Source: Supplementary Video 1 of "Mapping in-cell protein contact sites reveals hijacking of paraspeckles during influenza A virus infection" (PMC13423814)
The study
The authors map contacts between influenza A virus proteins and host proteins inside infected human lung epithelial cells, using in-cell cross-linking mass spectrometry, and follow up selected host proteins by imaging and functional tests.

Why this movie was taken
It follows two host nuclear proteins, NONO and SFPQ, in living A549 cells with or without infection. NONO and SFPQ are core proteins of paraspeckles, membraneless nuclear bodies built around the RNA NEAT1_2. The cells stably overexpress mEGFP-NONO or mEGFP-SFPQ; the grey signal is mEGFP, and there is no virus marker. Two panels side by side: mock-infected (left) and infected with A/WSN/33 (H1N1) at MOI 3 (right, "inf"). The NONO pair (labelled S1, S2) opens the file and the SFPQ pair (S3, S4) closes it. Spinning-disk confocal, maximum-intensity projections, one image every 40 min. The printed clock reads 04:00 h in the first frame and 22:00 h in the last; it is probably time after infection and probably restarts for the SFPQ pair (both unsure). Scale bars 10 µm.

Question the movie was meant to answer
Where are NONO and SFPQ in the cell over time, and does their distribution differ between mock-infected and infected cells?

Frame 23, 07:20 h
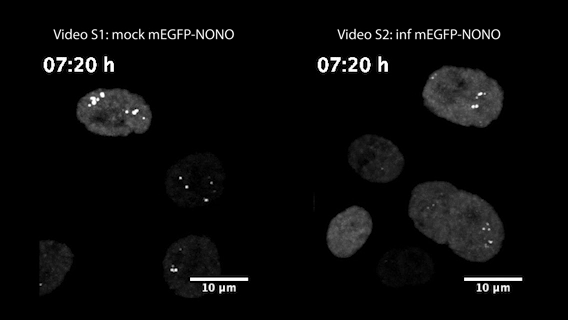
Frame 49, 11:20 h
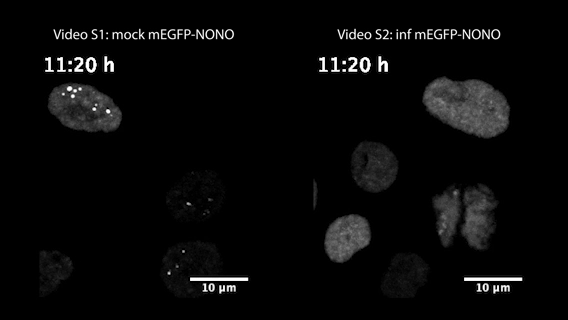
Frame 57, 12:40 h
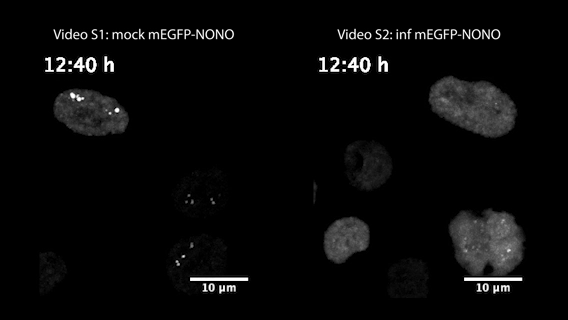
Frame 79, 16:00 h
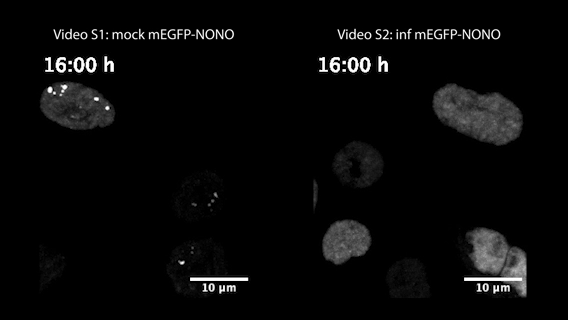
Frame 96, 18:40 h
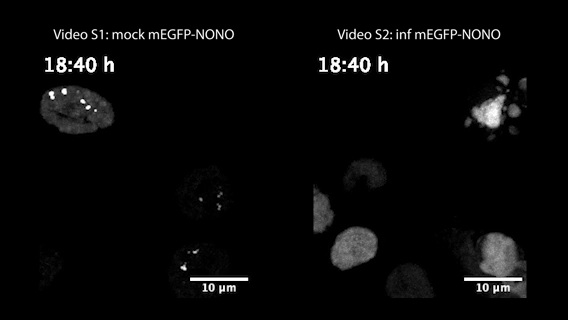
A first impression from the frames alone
NONO foci re-form as a presumed division ends, then disappear within about 80 minutes. Seen: the pair, free of foci by 08:40, becomes two ragged parallel bodies at 11:20, swells by 12:40 with many small foci in both halves, and is essentially clear of foci again by 14:00. Known: in other cells paraspeckles re-form when transcription resumes after mitosis. Inference: NONO can still assemble, but assembly is not sustained. Division may act as a natural reset that gives a burst of new scaffold RNA which then fails to persist. Early-G1 nuclear remodelling or transient nucleolar-derived foci are alternatives.

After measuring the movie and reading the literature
Dividing cell briefly regains weak NONO spots
In an influenza-infected culture, the one cell that apparently divided (1 of 1) had already lost its bright nuclear NONO spots, showed a few much weaker spots in both new nuclei for about 80 minutes, and lost them again; no uninfected division was filmed, so a link to the virus is untested.

This is one event: 1 of 1 apparent divisions in the infected NONO panel. The tests that would decide its meaning, a dividing mock cell, NEAT1_2 label, nucleolar, DNA and virus markers, cannot be run. No mock nucleus divides and there are no other movies.

NONO is a core protein of paraspeckles, nuclear bodies built on NEAT1_2 RNA. One cell with two touching nuclei starts with strong foci. Their summed excess falls from 1090 grey levels at 04:00 to 32 at 08:40 and 0 at 10:00. The paper reports this loss, at 4-8 h after infection.

Between 10:40 and 11:20 the smooth pair becomes two ragged plates. Visible GFP drops by 42%, then recovers past its earlier value as the bodies expand. Nucleolus-like dark areas are indistinct at 11:20-12:40 and distinct again by 14:40-15:20. I infer a division; a rounded-up binucleate cell is less likely but not excluded.

Weak foci then appear in both bodies: excess 121 at 11:20, 200 at 12:00, 260 at 12:40, 34 at 13:20 and 0 at 14:00. They start earlier than the first reader said and reach about a quarter of the original signal. The evidence is not uniform. A non-dividing nucleus in the same panel gives comparable summed excess from texture and residual spots (70-206), so the first two points rest on peak contrast; 12:40 is the secure one. Skewness hardly rises, and the later shrunken nuclei give scattered detections. Mock foci and the neighbours' texture stay steady, so focus or gain change is unlikely.

What the foci are is untested. The proposed burst of scaffold RNA that fails to persist needs RNA that nobody labelled. Appearance before re-expansion and loss as nucleoli return fit ordinary mitotic exit at least as well. A paraspeckle protein can sit at nucleolar caps outside paraspeckles: PMC7452982 shows it for SFPQ after actinomycin D. That caps also form in normal telophase is from memory; the paper could not be opened. Uneven chromatin in a projection also remains possible.

The nearest opened paper is the source itself: it has the general loss, and I found no division or rebound in the passages searched or Figs 4-6; Supplementary Fig. 4 was unavailable. My searches found no report of this sequence, but coverage of older cell-cycle work was poor.

Verdict: observation confirmed in one cell, with corrected timing and a weaker signal than described; mechanism undecided; no claim about infected cells in general.

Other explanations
1. NEAT1_2 paraspeckles re-form after division and infection removes them again (first reader's view). For: in these lines NONO foci co-localise with NEAT1_2; both daughters show them; 0 of 1 non-dividing nucleus that had foci shows a matching rise at 11:20-12:40 (118, 91, 89). Against: about a quarter of the earlier strength, present while plate-like, no RNA label, no mock division. Probability 0.22.
2. Uneven or folded chromatin in a maximum projection, not bodies. For: coarse texture at 11:20, some detections near edges, skewness hardly rises, later ragged nuclei give similar detections. Against: discrete points inside expanded nuclei at 12:40 vanish in 40 min without loss of overall signal. Probability 0.2.
3. Something else, including virus- or NS1-linked nuclear structures in an infected daughter: 0.08.
Separately, whether it divided: a binucleate cell rounding up with nuclei edge-on (0.12). For: two nuclei before and two after, median nearly unchanged at first (48 to 50). Against: ragged plates, nucleolar change, signal rise afterwards.
4. Focus, gain or splicing artefact: below 0.05.

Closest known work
Nearest opened: PMC13423814 itself. Same cells, virus and first loss. Left as new: the weak, short-lived foci in 1 apparent division.
PMC7452982 (opened in part): GFP-SFPQ gathers in nucleolar caps after actinomycin D, then NEAT1 disperses. Shows such foci need not be paraspeckles; differs: drug, SFPQ, no division.
PMC6236804 (opened in part): NS1 sends the paraspeckle protein RBM14 to nucleoli in WSN-infected A549; differs: RBM14, sustained, not tied to division.
PMC11086011 (opened in part): review citing raised NEAT1 and paraspeckles in influenza, opposite in direction.
PMC3428521, PMC6223218, PMC10801543 (opened in part): no passage on paraspeckle re-formation after mitosis found.
Not opened: PMC2696186 and PMC1266428 are outside the collection. From memory only, paraspeckle proteins occupy perinucleolar caps in normal telophase; if so, this is largely known biology.

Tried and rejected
Two detectors were contaminated by scale bar and nuclear edges, so the masked versions were used; the unfavourable counts are stated in the details. A check 'top' rows carry wrong clock labels and were not used. A mock division as control: none found. A cytoplasmic halo at 11:20: clipped by the display, uninformative. Focus drift, gain change and splicing: rejected. Nucleolar exclusion was judged by eye only; the automated dark fraction was affected by edges and not used.

